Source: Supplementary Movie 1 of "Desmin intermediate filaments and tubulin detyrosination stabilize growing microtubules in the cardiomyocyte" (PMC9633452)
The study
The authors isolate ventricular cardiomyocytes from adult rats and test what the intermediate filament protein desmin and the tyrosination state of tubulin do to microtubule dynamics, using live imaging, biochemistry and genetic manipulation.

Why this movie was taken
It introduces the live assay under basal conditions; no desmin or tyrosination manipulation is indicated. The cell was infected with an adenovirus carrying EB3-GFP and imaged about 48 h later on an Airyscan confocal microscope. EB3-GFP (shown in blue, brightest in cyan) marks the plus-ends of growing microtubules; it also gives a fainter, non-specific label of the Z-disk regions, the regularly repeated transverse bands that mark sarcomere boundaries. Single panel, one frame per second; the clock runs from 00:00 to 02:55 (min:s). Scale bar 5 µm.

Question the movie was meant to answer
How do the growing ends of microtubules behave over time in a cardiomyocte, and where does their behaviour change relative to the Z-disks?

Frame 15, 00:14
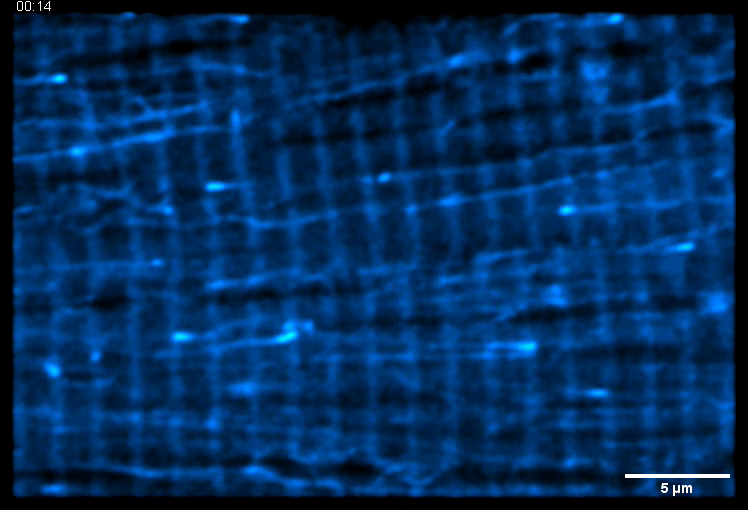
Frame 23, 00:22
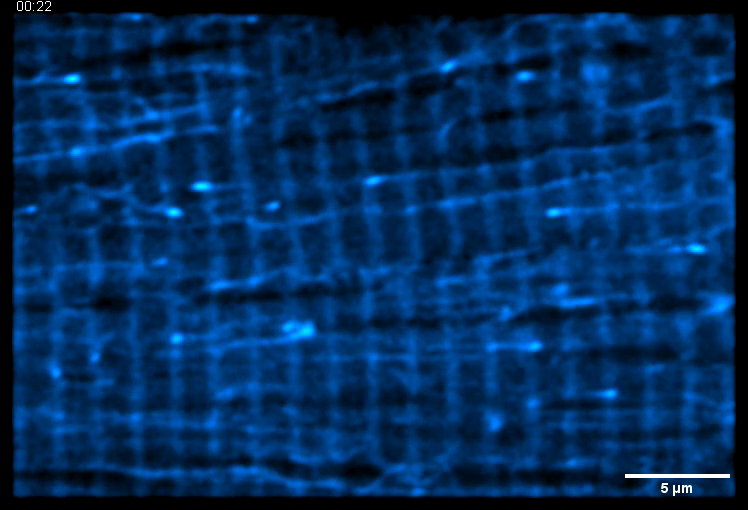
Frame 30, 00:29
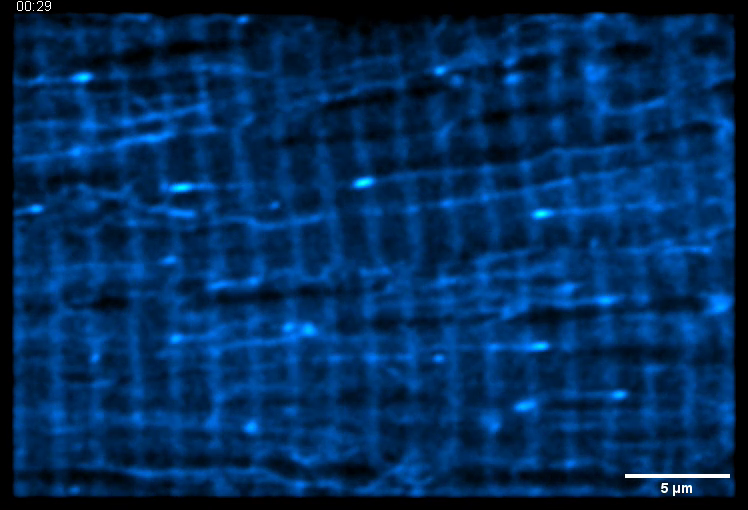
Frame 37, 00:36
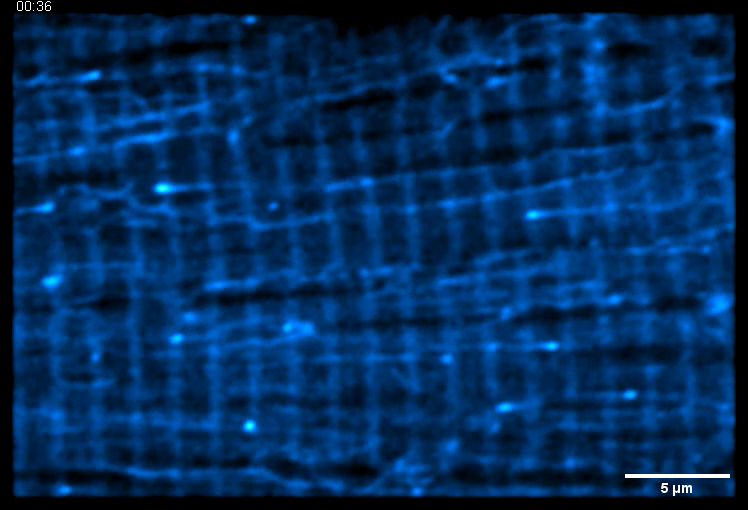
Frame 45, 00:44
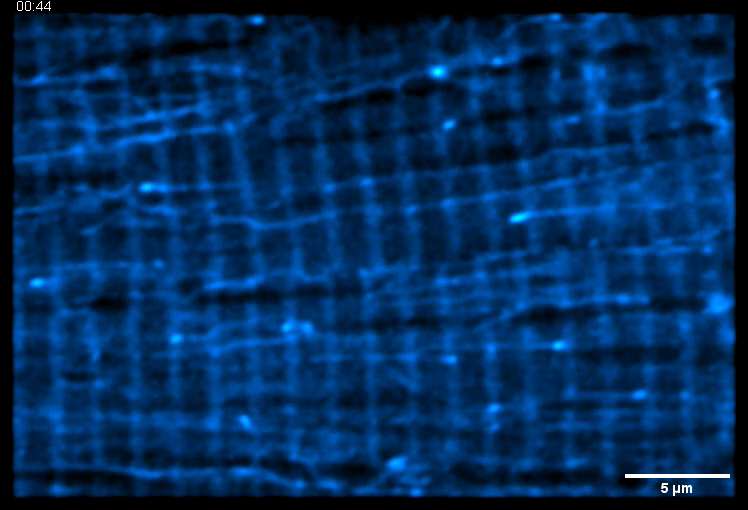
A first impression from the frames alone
Ends on neighbouring tracks repeatedly stall or lose their caps at nearly the same level. Seen: the leader of the low pair is lost here at about 00:12, and its follower stalls at a similar level around 00:20-00:25 before moving on. Later ends lose their cap or stop nearby at 01:19-01:22, 01:28-01:35 and 02:15-02:17. A cap rebuilds and creeps there from about 02:26. I estimate these positions fall within roughly 0.6-0.8 µm. The notes report each event separately and do not link them. Inference: a lasting local barrier may act on several adjacent microtubules, so Z-disks in one cell may differ in strength.

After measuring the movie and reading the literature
Microtubule tips repeatedly stop at one Z-disk
In one patch of one heart muscle cell, all five approaching microtubule growth runs (about four microtubules) slowed or stopped at the same sarcomere boundary, but tips stop at roughly half to two-thirds of boundaries elsewhere in this cell, so it remains open whether this boundary is special.

First, what is missing: no stain identifies what lies at this Z-disk, the other movies are too sparse to test one segment, and the key statistical test came out borderline.

Growing microtubule ends in heart muscle cells advance from one Z-disk to the next and often stop there. The first reader saw ends stopping at one Z-disk level and proposed a lasting local barrier.

The stops are real: 5 of 5 approaches in one cell. Two ends arrive together; the leader loses its cap at frame 14 and shrinks, while its neighbour slows for about 12 s and continues. A third run stalls and is lost at frames 76-82, a fourth at 92-107, and a fifth dims at 139-142, rebuilds its cap and creeps past. Event mid-points fall within 0.6-0.8 µm along the cell and 0.67 µm across it. Drift is far smaller. The third and fourth runs look like one microtubule that shortened and regrew, so about four microtubules are involved. Stops lie on both sides of the Z centre, and two runs get through.

Is that more than traffic predicts? As tracked, 45 of 67 approaches elsewhere also stopped, making 5 of 5 unremarkable (chance 0.137; scan for the best segment P = 0.14-0.15). But checking each of those stops on kymographs showed some were comets that the tracker lost or that left the image. With corrections the rate elsewhere is 52-65%, chance of 5 of 5 is 0.037-0.112, the scan P is 0.05-0.125 and agreement within segments P = 0.023-0.058. Counting the regrown microtubule once gives scan P 0.07-0.10 and agreement P about 0.05. This goes against my first reading and leaves the barrier idea open. Against it, segments outside this site show no excess agreement in 11 pairs, stops moved along their own tracks make clusters as large, and this was the busiest segment, so it was the easiest to notice. Power is about 40%.

The paper says of this movie that microtubules often pause at each Z-disk region, and Fig. 1b shows successive runs on one track stopping at the same Z-disk. It attributes Z-disk stabilisation to desmin. All five figures were viewed; none maps individual Z-disks. Skeletal muscle work reports repeated growth along lasting tracks.

Best reading: ordinary Z-disk stopping on a busy bundle, partly counted twice (about 72%). A special segment is possible (about 17%). The cause is untested. Longer imaging of repeated approaches, followed by desmin and T-tubule staining of the same cell, would decide.

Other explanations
1. Lasting local barrier, a stronger Z-disk segment (about 17%). For: 5/5 stops over about 135 s at four lateral positions within 0.67 µm; corrected agreement P 0.023-0.053, scan P 0.05-0.10. Against: one site picked by eye; about four microtubules; two of five runs pass; stops on both sides of the Z centre; no excess outside the site.
2. The same microtubules regrowing on one track and counted as new ends. Shown for C1/C2; plausible for D, which follows the y of an earlier comet to its left. Part of the best explanation, so it has no separate probability.
3. Contact between neighbours: A slows just as B's cap is lost beside it, frames 14-18. One event of five, untested (about 5%).
4. Imaging artefact: drift, focus, or Z-band label read as a stalled tip (about 2%). Against: sub-pixel drift, and caps visibly dim, retract or move on.

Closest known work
PMC9633452 (source, opened): nearest. Same movie; Z-disk pausing, loss and rescue as a population bias, and repeat stops at one Z-disk on a single track (Fig. 1b). Left as new: only the unproven idea that one Z-disk segment stops several neighbouring tracks more than others do.
PMC6759837 (opened, passages): skeletal muscle; microtubules grow along stable ones on lasting tracks, with uneven speed and pauses. Differs: cortical grid, no Z-disk stop clustering in the passages read.
PMC8213705 (opened, passages): vimentin filaments reduce catastrophe and promote rescue in vitro. Differs: no sarcomeres.
PMC6035287 (abstract opening only): CLASPs suppress catastrophes, including those from physical barriers; lead only.
The cardiomyocyte study cited as ref. 13 was searched for and not found.

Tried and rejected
My first conclusion, 'met the chance criterion', relied on a stop rate of 67% inflated by tracker losses and image-edge exits; corrected in checks and the interpretation moved to 'cannot tell'. The manual check covered stops only: passes were not re-checked for missed pauses, so the true rate elsewhere could be higher than the corrected one. My manual relabelling (7 ends) was not blinded.
Six window/pause settings: P for agreement 0.059-0.335; four reduce the focus to 4/5 or 4/4.
Power for strong heterogeneity was only about 40%, so negative results are weak.
Z bias in the tracker is weak: 60% of ends within a quarter sarcomere of a Z-disk against 48% of comet time, and the all-stops phase histogram is nearly flat.
The tracker cut A at frame 18 and joined its continuation to B; the focus total of five matches the hand reading, individual labels do not.
The desmin knock-down movie was rejected as a negative control: dense tracks, one dark frame.

